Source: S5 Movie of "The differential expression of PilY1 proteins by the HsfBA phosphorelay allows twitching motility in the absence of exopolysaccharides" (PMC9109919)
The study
M. xanthus moves over surfaces by gliding, or by twitching, in which type IV pili extend, bind exopolysaccharide (EPS) and retract. The authors use genetics to study how EPS, its regulators and pilus proteins contribute to movement.

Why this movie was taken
It is one of a set of mini colonies of different genotypes. This strain is ΔepsW ΩcglB pilY1.1*: epsW (a regulator needed for EPS production) is deleted, cglB (a gliding motility protein) is disrupted, and pilY1.1 (a pilus assembly protein) carries a mutation, a premature stop codon. Single panel, greyscale, no fluorescent marker; cells appear as dark rods. According to the methods, colonies were imaged on a 1% CYE agarose pad with a 40x objective at room temperature. 63 frames, 30 s apart; the printed clock runs from 00:00 to 31:00 (read as min:s). Scale bar 5 µm.

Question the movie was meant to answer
How do the cells and the edge of the mini colony behave over about half an hour in this genotype?

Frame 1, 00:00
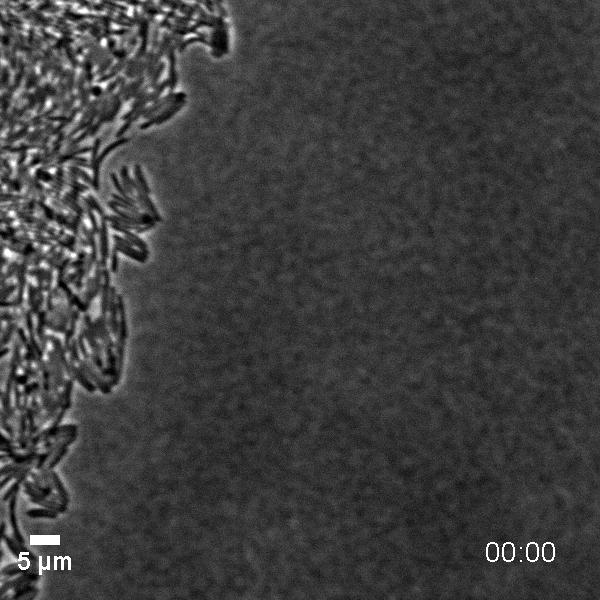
This is the rim of a young *Myxococcus xanthus* colony, where flexible rods several micrometres long normally spread over agar using two engines. In gliding, CglB, an outer-membrane adhesin, helps couple the internal motor to the surface; with *cglB* disrupted, that route should be closed. In twitching, pili extend from the leading pole, attach and retract, hauling the cell forward. EPS coats cells and is left on the substrate, and other work indicates that pili bind it and that it promotes retraction; cells without EpsW make little EPS and swarm poorly by pili (PMC4671073). PilY1 proteins, with minor pilins, prime pilus assembly and sit at the tip, where they may affect adhesion. *M. xanthus* has three such sets, and set 1 or set 3 alone suffices for pili and twitching (PMC7541494), so losing PilY1.1 should not by itself remove the pili but may change their tips. The experiment therefore asks how cells move, if at all, with little EPS and a truncated or missing PilY1.1.

At the start, the cells form a crowded, probably multilayered interior with a ragged margin. There, neighbours lie side by side in small rafts, some fanning out or converging at a tip, and one long cell bends outward. No separate cells lie on the agar ahead. This cohesion could reflect pilus-mediated contacts, residual adhesion, or simply growth and packing. Such projections could come from active movement or from pushing by growing cells; one frame cannot say which.

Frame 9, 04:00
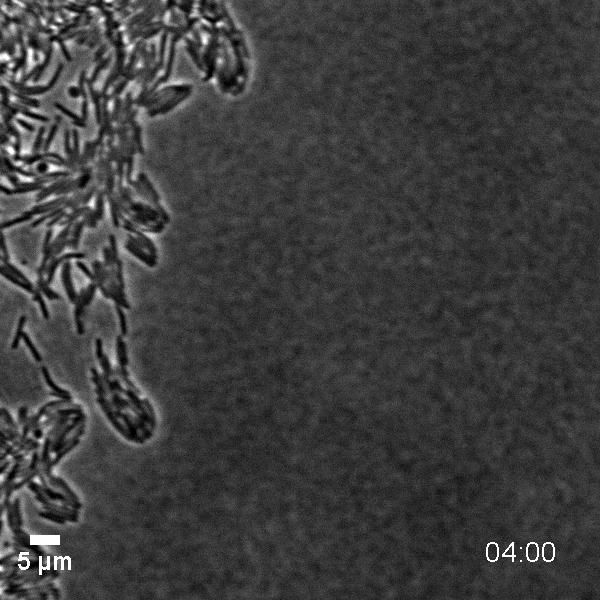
The cells are moving actively, mostly as groups. A raft of side-by-side rods at the lower rim pulls away from its neighbours and advances about 10 µm in four minutes, roughly 2-2.5 µm/min, with a compact front and a few cells trailing. The cell mass at the upper rim also extends by several micrometres. Growth, with a doubling time of hours in *M. xanthus*, could not do this, so pushing by dividing cells, which I left open earlier, is not the main driver here.

Pilus retraction is the likeliest engine: in a companion movie of a Δ*pilA* Ω*cglB* colony, neither the packed cells nor isolated ones move in five minutes, so with CglB disrupted little gliding seems to be left. The rafts probably travel together because pili and surface material bind neighbours. Movement is patchy: two small rafts at the middle rim shift only about 1 µm. Behind the front, cells rearrange and the packing loosens, exposing agar, so the colony is redistributing its cells. The parental Δ*epsW* Ω*cglB* colony, also filmed, keeps its edge almost in place for half an hour, so the *pilY1.1* mutation is probably what lets this edge advance.

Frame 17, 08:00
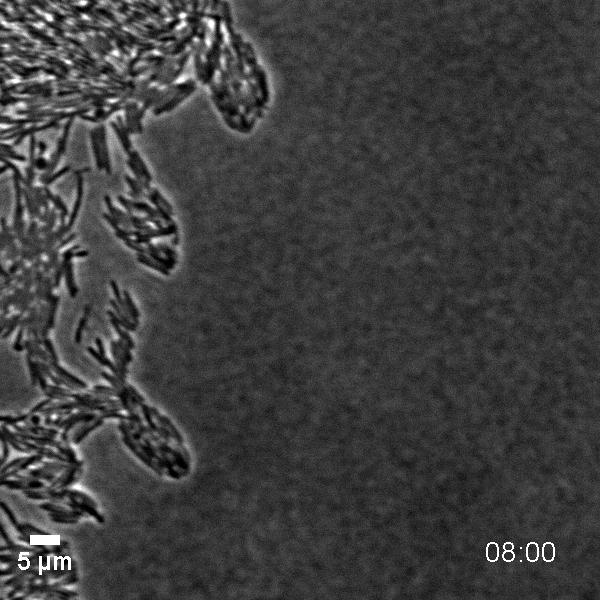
The colony is now advancing as a few fingers while cells behind them flow between groups. The lower raft keeps its compact front and moves about 9 µm, near its earlier 2 µm/min. Cells from the colony catch up and join its rear, so its separation was temporary. The upper finger gains 6-7 µm and widens. The two slow middle rafts merge, but their leading edge moves only about 2 µm.

Behind them, the cell sheet splits around 06:30, leaving bare agar and a thin cell chain to the merged raft, while a dense, largely aligned stream fills the upper interior by 08:00. This speed and reversible joining fit pilus retraction acting on neighbours as well as on the agar, with shared contacts perhaps aligning cells and keeping rafts intact. Residual EPS or another pilus-binding material could provide the anchor. A small raft beside the upper finger barely moves, so cells may need sufficient group size or favourable polarity to advance.

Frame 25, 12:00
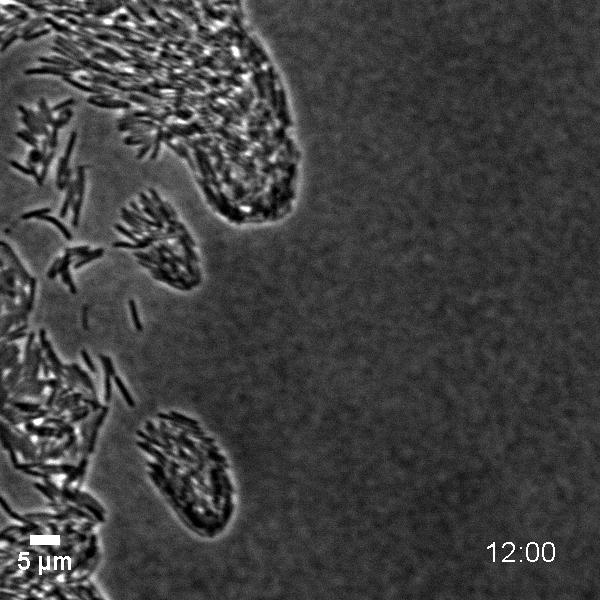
The colony is now moving as cohesive swarms that gain cells and then break free, while cells left alone stall. The dense stream pours into the upper finger and turns its narrow neck into a broad lobe. The finger's tip advances at about 2 µm/min until 10:00, then at roughly 6 µm/min. The small raft beside it, nearly still before, is absorbed. The lower raft gathers its trailing cells, detaches from the colony after 10:30 and still covers about 11 µm, so it needs no push from behind. The middle raft also separates but gains only 4-5 µm.

In contrast, a lone cell between these rafts stays put from 09:30 to 12:00, and a nearby cluster of a few cells mostly pivots in place. This weakens the case for residual gliding, which can move isolated cells, and fits pilus-driven movement that depends on neighbours. Probably, cells in a group offer each other pilus anchors or share scarce surface material, although a lone cell could also be inactive.

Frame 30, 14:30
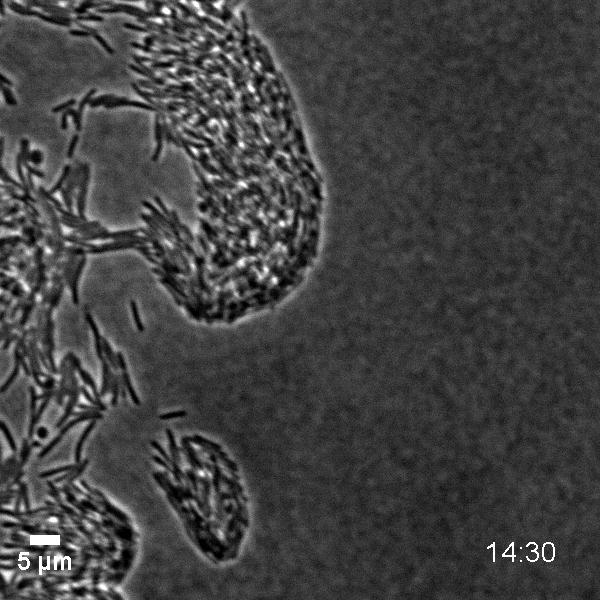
The largest swarm now overtakes and absorbs a smaller one. The upper finger keeps advancing at about 6-7 µm/min, while the middle raft ahead of it creeps at roughly 2 µm/min. They meet around 13:30 and by 14:00 share one front. Agar opens behind the finger as its supplying stream drains into it, so cells are relocating rather than the colony expanding uniformly. Larger groups probably move faster because more cells offer pilus anchors and share surface material, though local polarity could also matter.

Chains show how cells rejoin. The pivoting cluster links the colony to the middle raft by 13:00, and this bridge thickens. Another chain touches the lower raft at 13:00, then breaks, leaving one cell behind that shifts only 2-3 µm, perhaps still tethered by pili. The other lone cell remains still, now for five minutes, strengthening the case for neighbour-dependent movement, although inactivity is not excluded.

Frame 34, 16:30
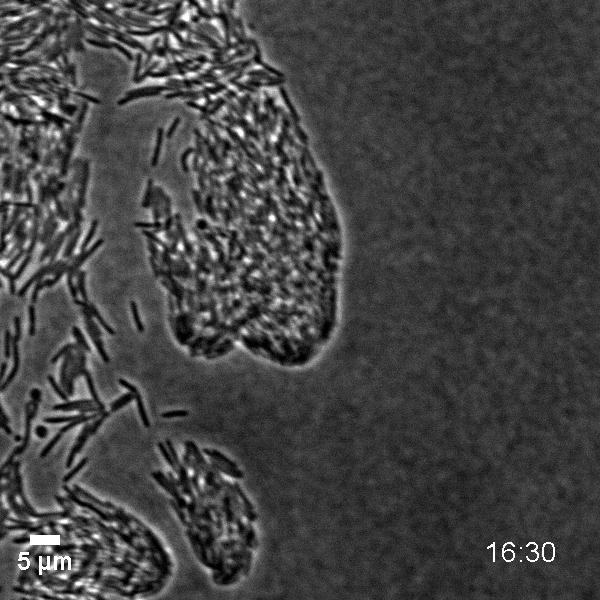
The big swarm is cutting its ties to the colony, and its front is dividing into two lobes. A notch opens around 15:30. The lobe nearer the colony, roughly where the slower middle raft was absorbed, gains about 5-6 µm in two minutes, while the outer lobe gains about 10 µm and overtakes it. The groups had therefore probably joined without fully coordinating, each pulling by pili in its own direction, although new alignment after merging could also split a front.

The bridge to the colony thins to a few cells, then parts by 16:00, while the swarm keeps advancing. At its neck, cells turn crosswise and spread out, suggesting that supply from behind is weakening.

The swarm also sheds cells: one dropped at its rear by 15:00 then stays in place, and the older lone cell has not moved since 09:30. Such repeated stalling favours neighbour-dependent movement over individual inactivity. Meanwhile, a new broad lobe from the lower colony advances about 7 µm, faster than the swarm's inner lobe.

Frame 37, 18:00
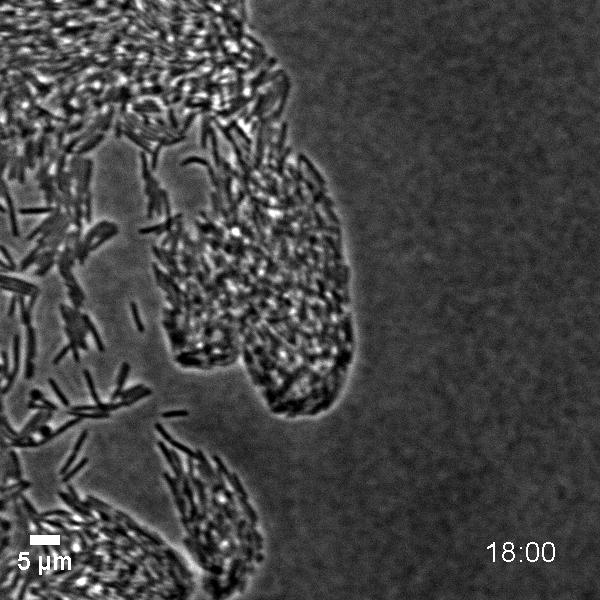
The upper colony is resupplying the neck of the big swarm, while the swarm's lobes increasingly act on their own. The outer lobe gains 8-9 µm in 90 s, about 6 µm/min, but the inner lobe gains only 1-2 µm. They share cells and surface, so this difference probably reflects local alignment or pilus polarity rather than group size alone.

Behind them, cells bridge the bare gap by 17:00, and a dense, mostly crosswise stream fills it by 18:00. This qualifies my view that supply is weakening: cells arrive, but the neck stays loosely strung, perhaps because they must turn before joining the lobe.

Two cells dropped at the rear barely shift until the advancing mass reaches them, and the older lone cell stays still. A curved cell changes its bend without travelling. In contrast, a cell beside the lower raft appears to cross a short gap to its tail by 17:00, so nearby neighbours may suffice. The lower colony lobe also catches this raft and touches it by 18:00.

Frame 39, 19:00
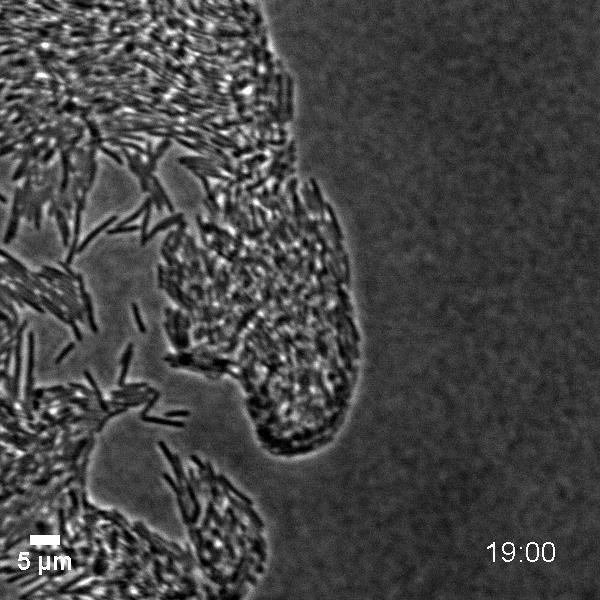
The colony is reconnecting its scattered groups: dense streams refill sparse regions on both flanks within a minute. The upper stream packs crosswise cells into the big swarm's neck, so the loose stringing I described was only brief, and the curved cell that bent in place is apparently taken in. A second mass pours through the thin chains of the lower colony, swallowing the two separate cells beside them and joining the lower lobe.

The swarm's outer lobe still gains 6-7 µm/min, but the inner lobe moves only about 1 µm. Cells at the inner front now lie mostly parallel to its edge. Because pili pull from the poles, sideways cells would contribute little forward traction, which probably explains the stall, although a stall could also turn them.

The old lone cell remains still. Another cell stays almost in place until a chained cell extends alongside it, again suggesting that contact must come from the group.

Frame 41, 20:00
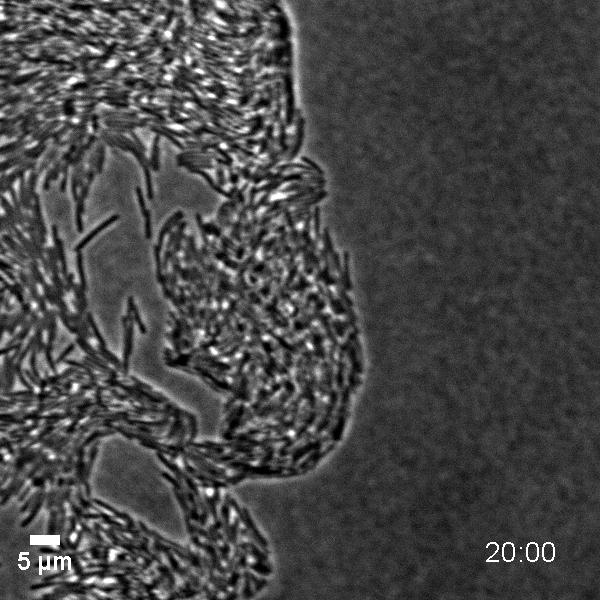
The big swarm, the lower raft and the lower colony lock into one network that encloses bare agar. The thin chains and small raft of the lower colony thicken within a minute into a dense, aligned stream. By 20:00 a band of cells joins this stream to both the swarm's tip and the lower raft's tail, though which side supplied the band is unclear. Meanwhile the swarm's outer lobe slows to about 3-4 µm/min and widens toward the colony, and cells along its tip now lie parallel to the edge. Sideways poles would again give little forward pull, and contact with the stream may divert cells further.

Contacts also break. The chain to the swarm's rear thins and parts, leaving a few cells strung in the gap. At the neck, a bundle curls outward, probably bent by incoming cells.

The stream overruns one stalled cell. Another stays put even when a neighbour moves up to touch it, so one contact is not immediately enough.

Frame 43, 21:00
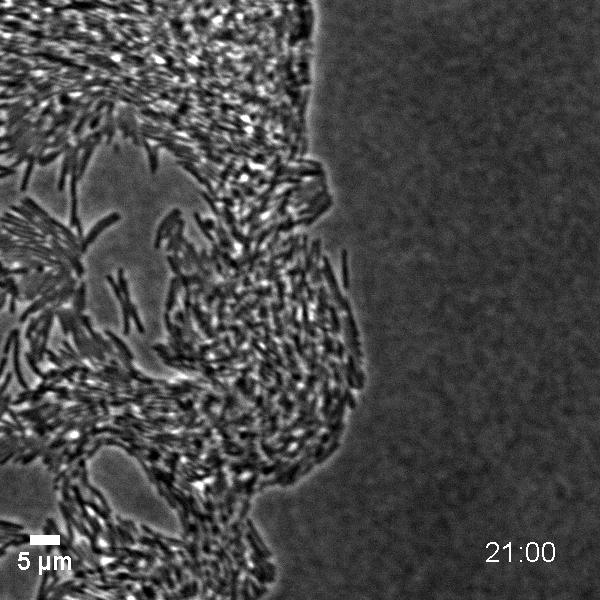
The lower stream now fuses with the rear of the big swarm into one broad junction, but the swarm's front gains little. The cleft between them is still open at 20:30, then fills along about 8 µm within 30 s. This abrupt closure fits pili reaching across a narrowing gap and drawing cells together, although crowding from both sides could also close it. Incoming cells probably thicken the junction instead of driving the front, where many cells still lie parallel to the edge. The upper colony's flank, in contrast, advances about 3 µm.

Supply has a cost behind the front: agar opens between the upper sheet and a raft of aligned cells, thinning their former connection to a single long cell.

In the enclosed pocket, a cell that had touched the stream leaves it and slides about 5 µm past its nearly still neighbour. This refines my neighbour-dependence idea: movement does not require a large group, and contact may provide a track or pilus anchor.

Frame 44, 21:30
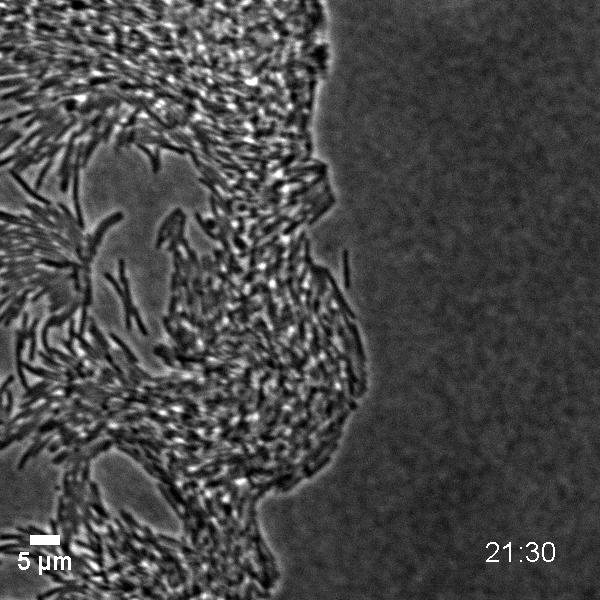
The upper colony is feeding its own flank more than the swarm's stalled front. Near the top of the flank, cells advance about 2 µm in 30 s, while the swarm's front gains less than 1 µm. Behind that flank, the stream becomes more visibly aligned, and its rear loosens into splayed cells with agar between them, again showing redistribution. Incoming cells may follow local alignment and pilus polarity rather than entering the already packed swarm.

On the swarm's shoulder, a cell at the outer edge stays still as its neighbours withdraw, opening a notch and stranding it on bare agar. The neighbours probably slid along the edge or back into the group, drawn by cell-cell contacts; the cell itself may be pilus-poor, inactive or simply lacking anchors.

In the pocket, the two crossed cells shift only about 1 µm, so the earlier slide was brief, and contact does not sustain movement. A long single-cell link still ties the upper sheet to the aligned raft, so the two groups have not fully parted.

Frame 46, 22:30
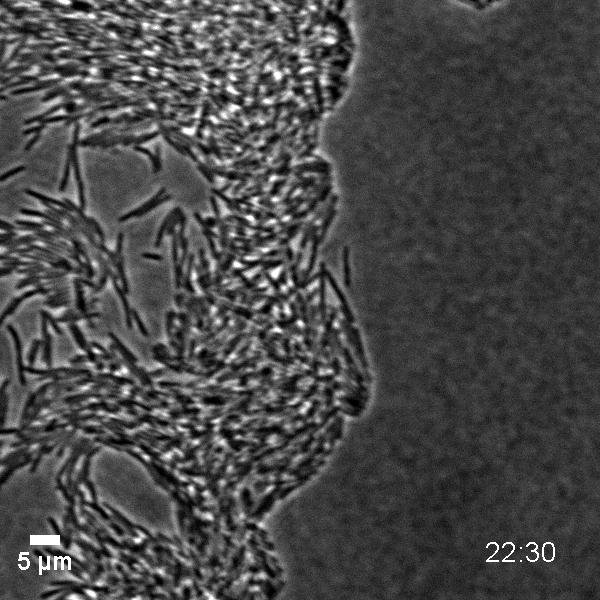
The colony is shifting its push to the upper flank, whose foremost cells gain about 4 µm in a minute while the swarm's front gains only 1 µm. The swarm thins behind that stalled front: agar shows between splayed cells at the neck, and its edge cells separate. Cells from the shoulder slide into the notch, lying along the edge, but the stranded cell beside it stays still. The upper sheet draws off toward the flank, widening the gap to the aligned raft.

In the pocket, the raft reaches the crossed pair, while a bundle of a few cells elongates away from it, breaks loose by 22:30 and extends its tip about 8 µm. This weakens my claim that small groups stall: a few cells in contact may pull on each other or share surface material, which would be enough for pilus-driven movement. A short lone cell also appears nearby, of unclear origin.

Ahead of the flank, another group enters from beyond the field, probably a neighbouring swarm.

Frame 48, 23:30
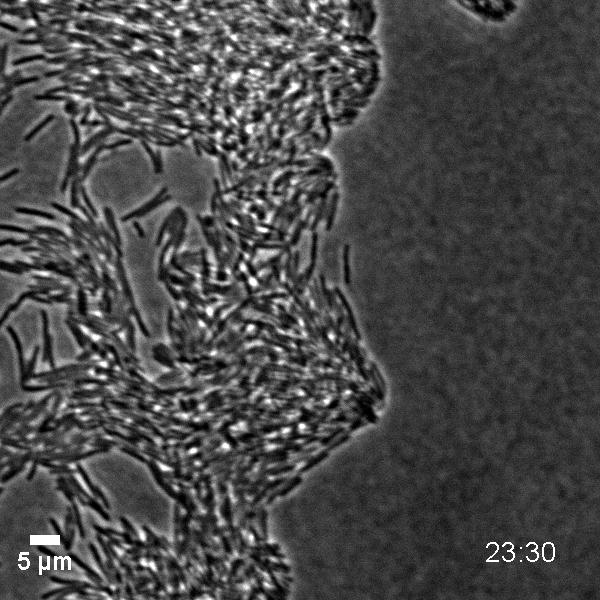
The big swarm is getting under way again, in a new direction. Having run along the colony's rim until it met the lower stream, it now pushes out from what was its outer flank, away from the colony and roughly at a right angle to its earlier path. Its front gains less than 1 µm by 23:00, then about 2 µm in the next 30 s, and it sharpens into a point on which cells from the lower stream now converge. So the stall was temporary. It supports the view that orientation matters: with more poles directed at the tip, pili could pull it forward, although pushing from the stream may contribute. The neck pays for this, as agar widens between its splayed cells. The upper flank still leads, gaining 4-5 µm in a minute, and its retreating sheet leaves a cell behind at the rear.

In the pocket, the short lone cell turns by about 50°, mostly by 23:00, then travels about 4 µm end-first toward a nearly still bundle. Isolated cells are therefore not always immobile; a pilus may have caught the bundle and reeled the cell in. The stranded cell at the shoulder stays nearly still, while the aligned raft closes up with the lower stream.

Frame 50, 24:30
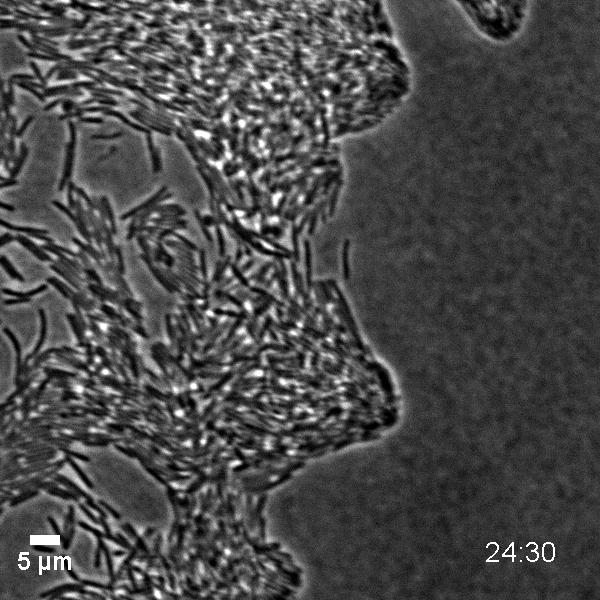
Movement is turning inward on itself at the pocket, where a curled bundle on the swarm's inner flank grows within a minute into a whorl of tightly bent, side-by-side cells. Cells probably keep following and pulling on one another around a closed track, so motility continues but yields little net advance. Packing of flexible rods by crowding could add to the curl. The whorl reaches the nearly still bundle and apparently takes in the short lone cell.

The swarm's tip hardly moves until 24:00, then gains about 2 µm as it blunts. Dark cells now lie along part of its edge, so edge orientation alone does not set its speed, which weakens my earlier link; pull or push from cells behind may count more. The upper flank speeds up from about 1.5 to 3 µm per 30 s. A slanted bundle now crosses the sparse neck, while the lower stream closes most of its cleft with the swarm.

The stranded shoulder cell slides about 1 µm along its own axis between 24:00 and 24:30 while staying detached. It is therefore held loosely enough to shift, perhaps tugged by a pilus, its own or a neighbour's.

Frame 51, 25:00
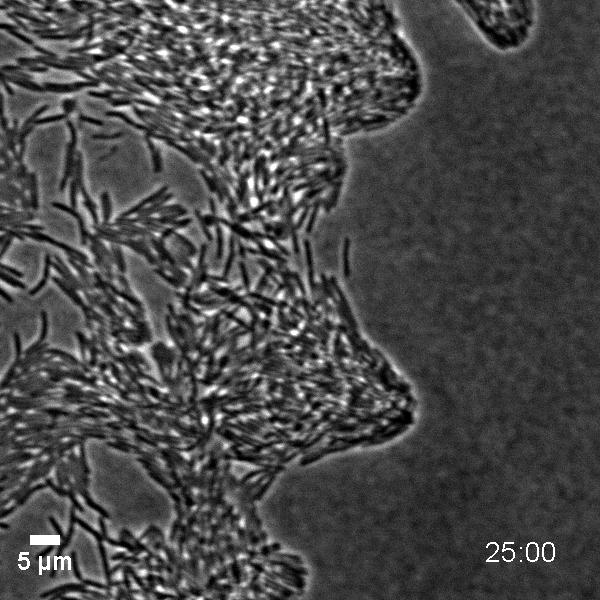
The swarm's front surges while the whorl behind it comes apart. The tip gains about 3 µm in 30 s, back near its earlier 6 µm/min, and sharpens from a blunt edge into a point toward which cells on both sides converge. This partly restores the link with orientation I had weakened: poles aimed at the tip would let pili pull together, although cells pushing from behind could also make the point. The upper flank gains about 2 µm, so the swarm is now the faster front.

In the pocket, the whorl opens within 30 s into a splayed bundle and a loose arc around bare agar, and the bundle's outer end meets the aligned raft. The closed track I proposed was therefore short-lived at best; cells probably peeled away along new contacts, perhaps pulled by pili on the raft, though release of bent, crowded cells could also unwind it. The neck stays sparse, and the stranded shoulder cell barely shifts beside this rapid rearrangement.

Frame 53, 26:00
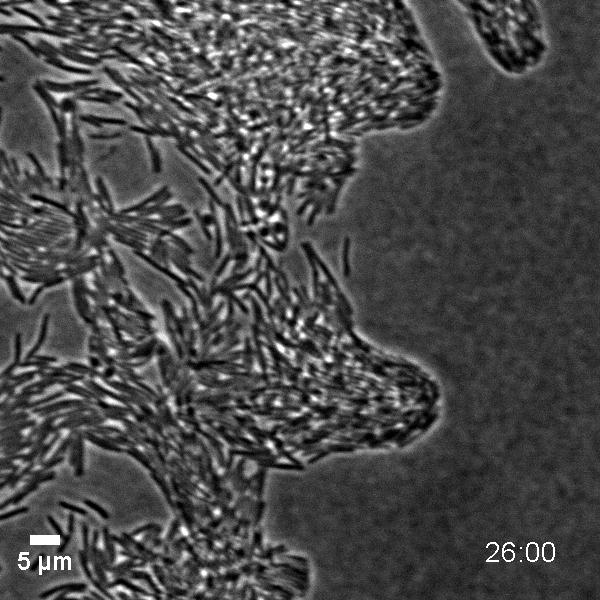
The big swarm stretches outward while its tie to the upper colony nearly fails. Its tip gains about 4 µm in the minute, slightly slower in the second half, and rounds from a point into a lobe without stopping. Tip shape therefore predicts speed poorly, weakening the link I partly restored. Behind it, many cells now lie along the finger's long axis, so pilus pulling through the group, with push from the rear, may matter more. The upper flank gains about 3 µm.

At the neck, cells gather into two opposing fans joined by only a few rods, as each group probably draws them its way. Round, dark bodies cluster there. They measure about 1.2-2 µm across, roughly twice or more the width of the rods, and similar bodies have sat among the cells since the start, so they may be rounded-up cells, although rods tipped upright by crowding and blurred by their height are also possible. The stranded shoulder cell remains still.

Supply persists elsewhere: a dense, aligned raft moves in from the colony and packs against the pocket's bundles, while chains near the lower stream break, leaving separate cells. The lower raft's front barely advances, so activity remains patchy.

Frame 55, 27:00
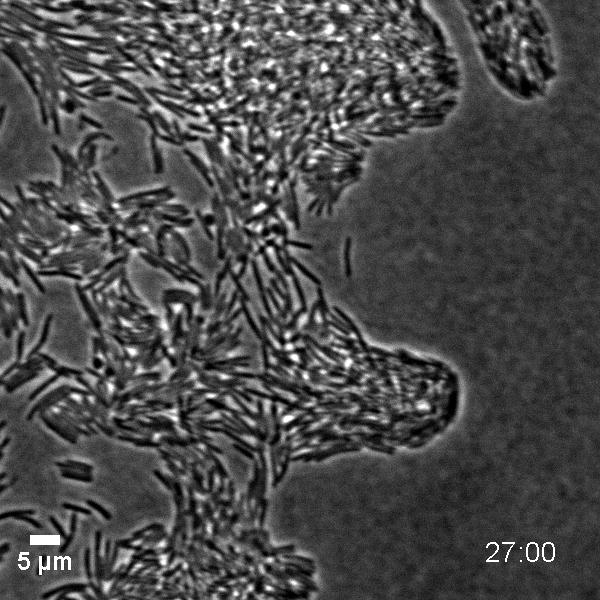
The big swarm is losing one of its supplies while its front slows. The dense stream entering from the colony thins by 26:30 and is broken by 27:00, leaving bare agar, a compact block of side-by-side cells at the swarm's rear and a separate raft of a few cells. Some cells probably followed the swarm and others drew back toward the colony, so the groups pulled the stream apart. The column linking the upper sheet to the pocket breaks too, but a broad column of cells still joins the swarm's rear to the lower colony.

The swarm's tip gains about 2 µm by 26:30, then only about 1 µm as it blunts, with dark cells lying along its edge. Lost supply may contribute, but the upper flank, still well stocked, slows similarly, so supply alone is a weak explanation. The neighbouring swarm advances about 5 µm in the minute.

At the neck, the fans resolve into spaced, near-parallel rods spanning the gap, probably aligned by pull from both ends. The stranded shoulder cell remains still.

